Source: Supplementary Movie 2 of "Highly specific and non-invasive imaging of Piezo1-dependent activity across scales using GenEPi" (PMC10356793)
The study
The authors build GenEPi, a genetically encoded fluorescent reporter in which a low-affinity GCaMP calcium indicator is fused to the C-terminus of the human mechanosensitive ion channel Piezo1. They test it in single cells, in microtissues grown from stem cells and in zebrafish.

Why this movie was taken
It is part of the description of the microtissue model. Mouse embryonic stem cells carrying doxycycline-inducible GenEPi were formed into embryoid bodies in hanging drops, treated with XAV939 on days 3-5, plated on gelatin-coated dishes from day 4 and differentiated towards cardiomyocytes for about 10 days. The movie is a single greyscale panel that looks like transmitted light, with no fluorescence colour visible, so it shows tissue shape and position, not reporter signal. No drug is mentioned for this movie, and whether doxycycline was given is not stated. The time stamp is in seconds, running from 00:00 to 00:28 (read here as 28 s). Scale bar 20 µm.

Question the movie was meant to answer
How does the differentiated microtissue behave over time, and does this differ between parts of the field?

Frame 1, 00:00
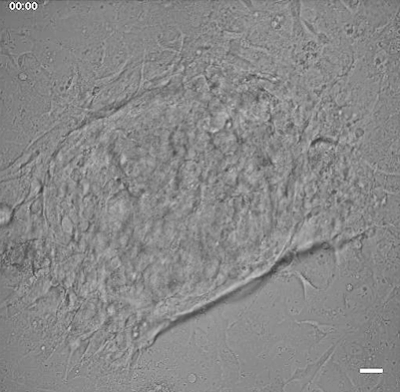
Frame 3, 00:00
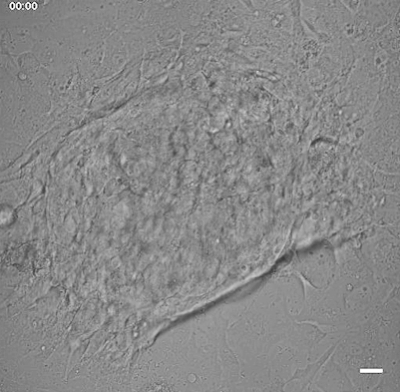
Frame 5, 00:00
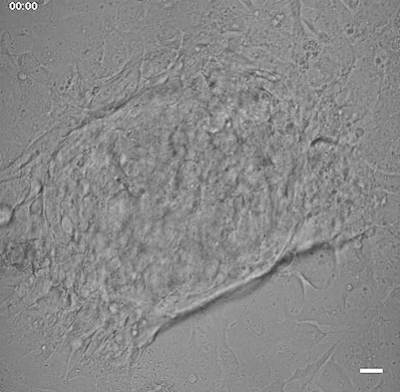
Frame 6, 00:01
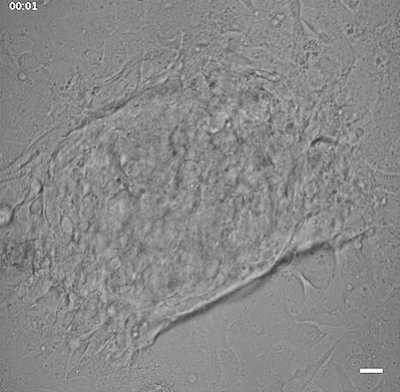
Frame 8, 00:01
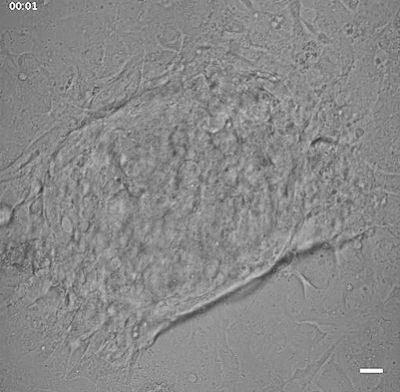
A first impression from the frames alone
A small off-centre contractile patch may drag a largely passive tissue and stretch its far margin on every beat. Displacement does not equal shortening here. The earlier measurements on this movie gave about 6-7% area loss in the interior toward the strand end. The interior near the tethered end changed by less than 1% although it moved almost 4 µm, and the margin beyond it was stretched by about 5%. Beating therefore seems to create three mechanical states in one tissue: compressed, carried and stretched. Piezo1 is known to open under membrane tension, so GenEPi might respond most in the quiet-looking stretched margin and least in the fastest-moving cells. The patch being the cardiomyocytes is inference, because no fluorescence is shown and thick cells can move through focus.

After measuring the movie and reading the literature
Beating core stretches its edge; scanning distorts it
In one filmed piece of stem-cell heart tissue, the central part shortened and the left edge stretched in every one of the 13 frames that caught them at the peak of a beat, but the movie appears to have been scanned line by line, so its frames mix moments of the beat and make beating look about three times too slow.

Untested first: this movie has no cell markers, no reporter signal, one focal plane and one tissue, so which cells are muscle, which are passive and whether Piezo1 responds cannot be settled.

The first reader proposed that a small off-centre patch drags a largely passive tissue and stretches its far margin. Stretch of the left margin holds. The small patch does not. The frames are also not snapshots.

The file holds 60 distinct images. In all 38 that catch a beat, motion is a single horizontal band while more than half the tissue rows are at rest. One beat phase plus a fixed delay per row explains 82% of row-wise variance, against 15% without the delay and 15-19% after shuffling. Held-out prediction works (R2 0.79, 0.79) but falls to 0.42 from first to second half, so beat timing drifts. The delay fills about 95% of a frame, so I infer a line scan; the paper lists laser-scanning confocals but not for this movie. The rate is then about 97 per minute, not the apparent 30. A mirrored slow-wave solution fits equally well, but inward-only motion (17 of 17 upper bands, 16 of 16 lower) and nearly still tissue below 11 upper bands argue against it.

This matters because contraction lasts about 87 ms, shorter than the scan of the tissue. A simulated, evenly shortening disc scanned this way read anywhere from 0 to -8%.

Strain along rows is little affected. Near the beat's peak the left margin stretches in 13 of 13 images (+2.4 to +4.4%), both core zones shorten in 13 of 13, and the fast-moving left interior shortens beyond 1% in only 2 of 13. The right margin stretches in none. Rebuilt at equal beat phase, the core loses about 7% area and the left, top and bottom margins gain 3-4%, with similar values in each half of the movie. Top and bottom are less certain: 5 of 6 raw frames each, with wide scatter.

Shortening beyond 2% covers 40-43% of the moving area, centred 11 um from its centroid. Large motion with little strain is expected between a shortening core and a stretched edge, so it does not mark passive cells. Out-of-plane motion remains possible.

The paper uses the movie only to show beating and already attributes activation in one attached cell to membrane pulling (Supplementary Fig. 16). A compressed centre with tensile flanks is published (PMC6895104). The biology is ordinary; the useful caution is not to read rate, wave or strain directly from these frames.

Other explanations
1. Small off-centre patch drags a mostly passive tissue (first reader). For: left interior moves most with little strain; right margin is not stretched; strongest shortening (below -4%) covers 26% of the moving area. Against: 40-43% shortens by more than 2% in both halves and its centre is 11 um from the centroid. A passive fraction cannot be excluded without cell markers. Likelihood 0.12.

2. A real slow contraction wave at 0.5 Hz, no scan effect. For: the row-delay fit has an equally good mirror solution, 0.241 beats per image. Against: bands follow image rows with almost no column delay (0.05-0.1 cycle); top bands move only down and bottom bands only up; rows 25-50 below 11 upper bands move only -0.27 to +0.10 um, against up to 3.8 um of displacement in the upper phase bins. Three of the 11 show about 0.2-0.3 um backward motion, slightly against my reading. Likelihood 0.03.

3. Stretch is only a scan artefact. For: a simulated disc with true -8% everywhere read from 0 to -8% locally once scanned. Against, left margin: row-direction strain +2.4 to +4.4% in 13 of 13. Likelihood 0.05 for the left, 0.25 for top and bottom.

4. Out-of-plane motion mimics strain. For: thick tissue, one focal plane. Against: flow raises image correlation to about 0.91-0.96 in displaced frames. Not excluded. Likelihood 0.20 as a major contributor.

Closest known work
Nearest, opened as passages: PMC6895104, strain maps of spontaneously beating cardiomyocytes, with compression at the contraction centre and tension on either side. Same: the pattern found here. Differs: camera video at 5 frames/s, no Piezo1 reporter. Left as new: only this one GenEPi tissue's numbers and the line-scan distortion and aliasing of this movie; no new biology.
Opened as passages: PMC7511828, motion in hiPSC-cardiomyocyte sheets, suggesting the central region may be passively stretched. Same: passive stretch in a beating sheet. Differs: central location, pacing.
Listings only, not opened: PMC10964252 (cardiac organoid PIV); PMC13289718 and PMC6201912 (raster or rolling-shutter distortion); PMC7870949 (Piezo1 and cardiomyocyte stretch).

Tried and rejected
Beat phase without row delay (15% of variance; held-out R2 -0.41 to 0.16). The 'shuffle' line in a check did not shuffle and is discarded; a check is valid. Flow components read as a travelling contraction, dropped after bands proved locked to rows. First reconstruction had row stripes from beat jitter; a check corrects timing per beat, and the a check halves do not, yet agree. Left-to-right timing: differences within about 10 ms, too close to jitter to claim conduction. Movie 3: three active frames lit mainly in upper rows, scan timing or anatomy, undecided. Bootstrap sd in a check is small because few images cover each row; image ranges and half-splits are preferred. A check stopped on an array error after its band counts; a check reran the rest.

